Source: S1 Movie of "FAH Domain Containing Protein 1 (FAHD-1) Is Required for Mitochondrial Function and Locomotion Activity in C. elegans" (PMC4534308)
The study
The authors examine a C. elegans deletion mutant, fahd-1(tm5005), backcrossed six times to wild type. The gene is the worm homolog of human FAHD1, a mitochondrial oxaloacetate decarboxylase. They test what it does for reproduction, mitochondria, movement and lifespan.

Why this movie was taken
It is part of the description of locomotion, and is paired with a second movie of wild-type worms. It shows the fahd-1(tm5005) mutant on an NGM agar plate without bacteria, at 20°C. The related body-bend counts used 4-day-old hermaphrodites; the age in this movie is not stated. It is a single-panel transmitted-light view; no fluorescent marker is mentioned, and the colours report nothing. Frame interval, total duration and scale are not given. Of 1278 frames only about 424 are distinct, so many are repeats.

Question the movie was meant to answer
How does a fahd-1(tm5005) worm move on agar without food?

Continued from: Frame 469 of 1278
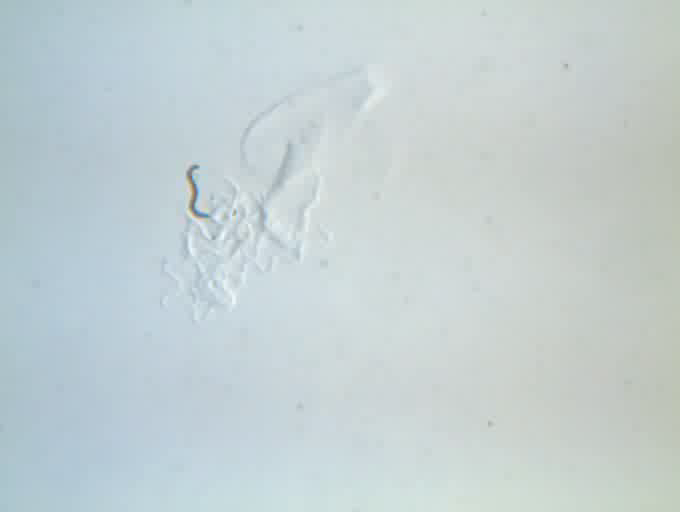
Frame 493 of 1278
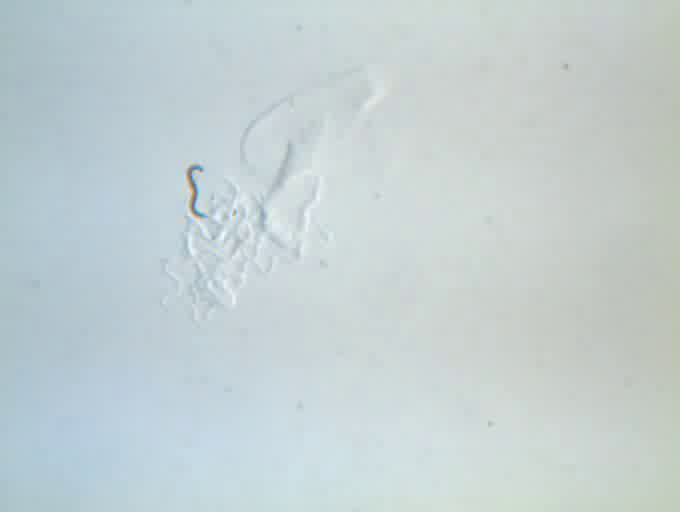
The worm draws its new half-cycle from the head into the neck: the small hook grows into a broader arch whose tip now turns back down over the inner side. Inner-side motor neurons are probably exciting a longer stretch of muscle while the outer side is inhibited.

The top of the arch stays almost where the hook first formed, while the tip extends beyond it and the trailing end withdraws slightly. Body has therefore fed through the bend, which now lies a little behind the tip. This begins to answer whether it would pass tailward, and makes the curl less purely a steering movement than I suggested last time. The segments behind keep alternating curvature, and the old corner opens slightly as the short tail section slides into it.

Head-to-neck handover thus works again, with ample bending strength. Advance is still small, so slow wave travel remains possible, as does a gradual exploratory turn back toward the tracked area.

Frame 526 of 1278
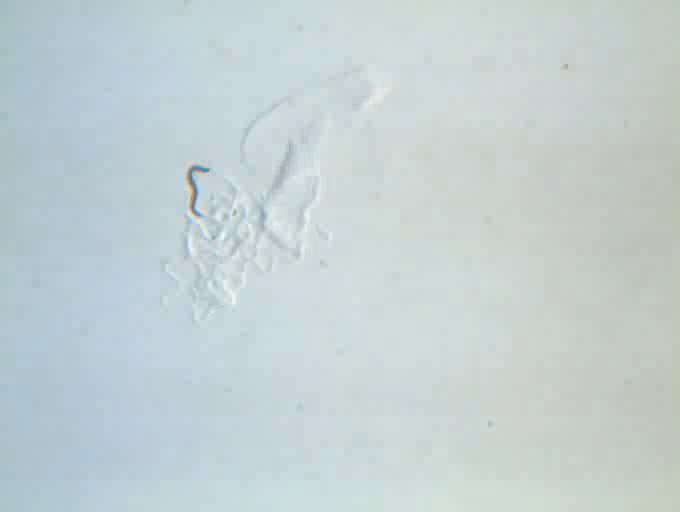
The worm ends this inward half-cycle at its probable head and begins to swing back while feeding forward. The tip stays curled at first, then unrolls, mostly after about frame 515, so the arch becomes a nearly straight arm meeting the trunk at a sharp corner. Inner-side head muscles are probably relaxing as the outer side takes over, while the neck holds the earlier contraction, the same front-first release seen around frames 181 and 325.

The corner keeps its place on the agar as the arm reaches farther beyond it and the short tail section withdraws a little. The inward bend therefore now sits farther behind the tip, which supports the tailward passage suggested last time. The tip also no longer turns back toward the body, so the curl looks more like half an undulation than a sustained turn.

No opposite curve has formed, so elastic recoil may contribute. The advance remains small, and its cause unresolved.

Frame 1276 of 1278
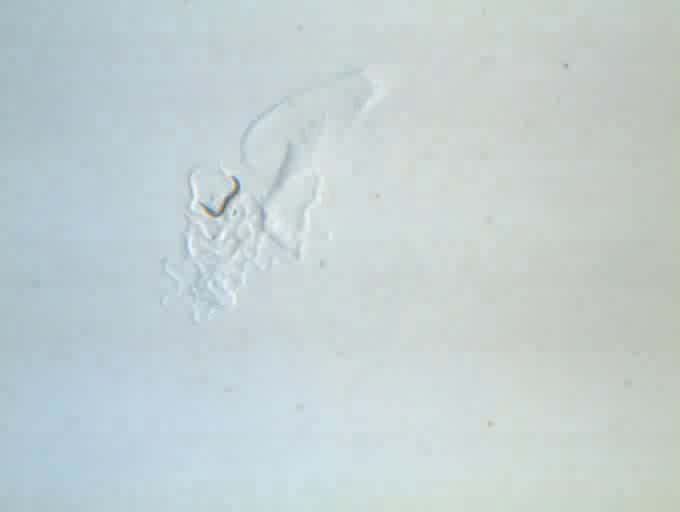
The worm crawls forward round a closed loop, makes one short reversal, and returns almost to its starting place instead of dispersing. The probable head leads throughout the loop: it arcs over the top of the tracked area and comes down the far side, while the trailing end leaves the posture held earlier as an empty groove. Three deep bends toward the inside of the loop (first strong at the head near frames 650, 810 and 980) each pass from head toward tail, so this is a repeating forward wave. Bends to the outside are shallower, and that one-sided bias, probably stronger muscle drive on the inner side, steers the arc.

Near frame 1095 the worm switches to backward crawling until about frame 1165. The tail pushes back out along its groove, the head is drawn back by about a quarter of a body length, and the bends now travel from tail to head. In other work, A-type motor neurons are essential for reverse locomotion and B-type for forward movement (PMC5780042), so command has probably passed briefly from one set to the other. Forward waves then resume, and the head, which had been pointing away from the loop, swings inward and reaches the groove it vacated earlier.

Sustained forward leadership makes the head assignment fairly secure, and my last note, which favoured half an undulation over a sustained turn, was too narrow: both are true, since undulation with a steady bias makes a circle. Net forward travel in this interval is about one and a half body lengths. The fresh grooves support the view that the crowded tracks are its own. A reversal followed by a change of heading resembles local search in food-deprived wild-type worms (PMC4880447), so circling alone does not show a defect caused by the missing enzyme.

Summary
The worm crawls when head motor neurons alternate muscle drive between sides and each bend passes tailward, gripped by a groove in the agar. The identification as *fahd-1(tm5005)* comes from the source; head identity is inferred, but one end leads almost all of the movement. Times are frame numbers only.

From frames 1 to 61 the worm unrolled a hook and began creeping. It curled its front inward (109–157), reversed that curl (181–205), and fed body through the new bend (229–253). Further inward curls peaked near 301 and 493, separated by a shallow outward swing (349), a near pause (373–397) and another outward swing (421). Bends stayed almost fixed on the agar while the body slid through them.

From 526 to about 1090 it crawled forward round a closed loop. It reversed briefly (about 1095–1165, a quarter of a body length), with bends running tail to head, then went forward again and turned its head inward. By 1276 it had covered nearly three body lengths of net forward path in all, yet its mid-point lay less than a fifth of a body length from where it began.

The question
The movie answers it largely. This worm moves by sinusoidal crawling that is slow, uneven and biased to one side, so it circles in its own tracks with almost no net displacement. Bends propagate from head to tail throughout the forward phases, and it can pause, reverse and turn. It is neither paralysed nor unable to generate thrust.

The paired wild-type worm, of similar body length and in a movie of similar frame number, crawled about six and a half body lengths without reversing and ended nearly five from its start. Per frame, the mutant's forward slide was about half as fast, its bends came about a fifth less often (one cycle per roughly 160 frames against 125), and each cycle carried it less far. These comparisons assume the same capture rate, which is not stated. With one worm of each genotype, they cannot show that loss of FAHD-1 is the cause, and local food search could also produce circling. Later work reports that *fahd-1* mutants move poorly and that restoring the gene in neurons partly rescues this (PMC6693844), which favours a circuit contribution over muscle energy alone; this movie cannot separate them.

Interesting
1. Small advance despite little slip. Bends held their places on the agar (229–277, 421–445), suggesting that slow or interrupted wave progression, rather than poor traction or weak bending, limits travel. Moderately sure. Timed midline tracking of many mutant, wild-type and rescued worms could separate wave speed, wavelength and amplitude.

2. Unequal half-cycles and circling. Inward bends were deeper than outward ones through most of the movie, and the average bend turns the body about 2.3 radians per body length, close to what its loop of nearly three body lengths needs. The wild-type worm's bends were nearly symmetrical. In other work, loss of the SMDD head motor neurons, or of their TRP-1 and TRP-2 channels, makes worms circle ventrally (PMC6010301), so a head-steering imbalance is one guess; ordinary steering is another. The asymmetry is clear here, its cause is not. Marking the vulval side and imaging calcium in head motor neurons across many worms would test it.

3. A dark spot uncovered as the tail slid off it (about 316–325) and still there at 1276. The body had covered that place since frame 1, so it may have been laid during the movie or been there before. It is small enough to be an egg, and *fahd-1* mutants are reported to keep laying eggs in buffer when wild type stops (PMC6693844), but excreted material or debris fits too. Low confidence. Higher magnification would identify it; if it is an egg, tracking egg-laying with locomotion could show whether the two are linked.

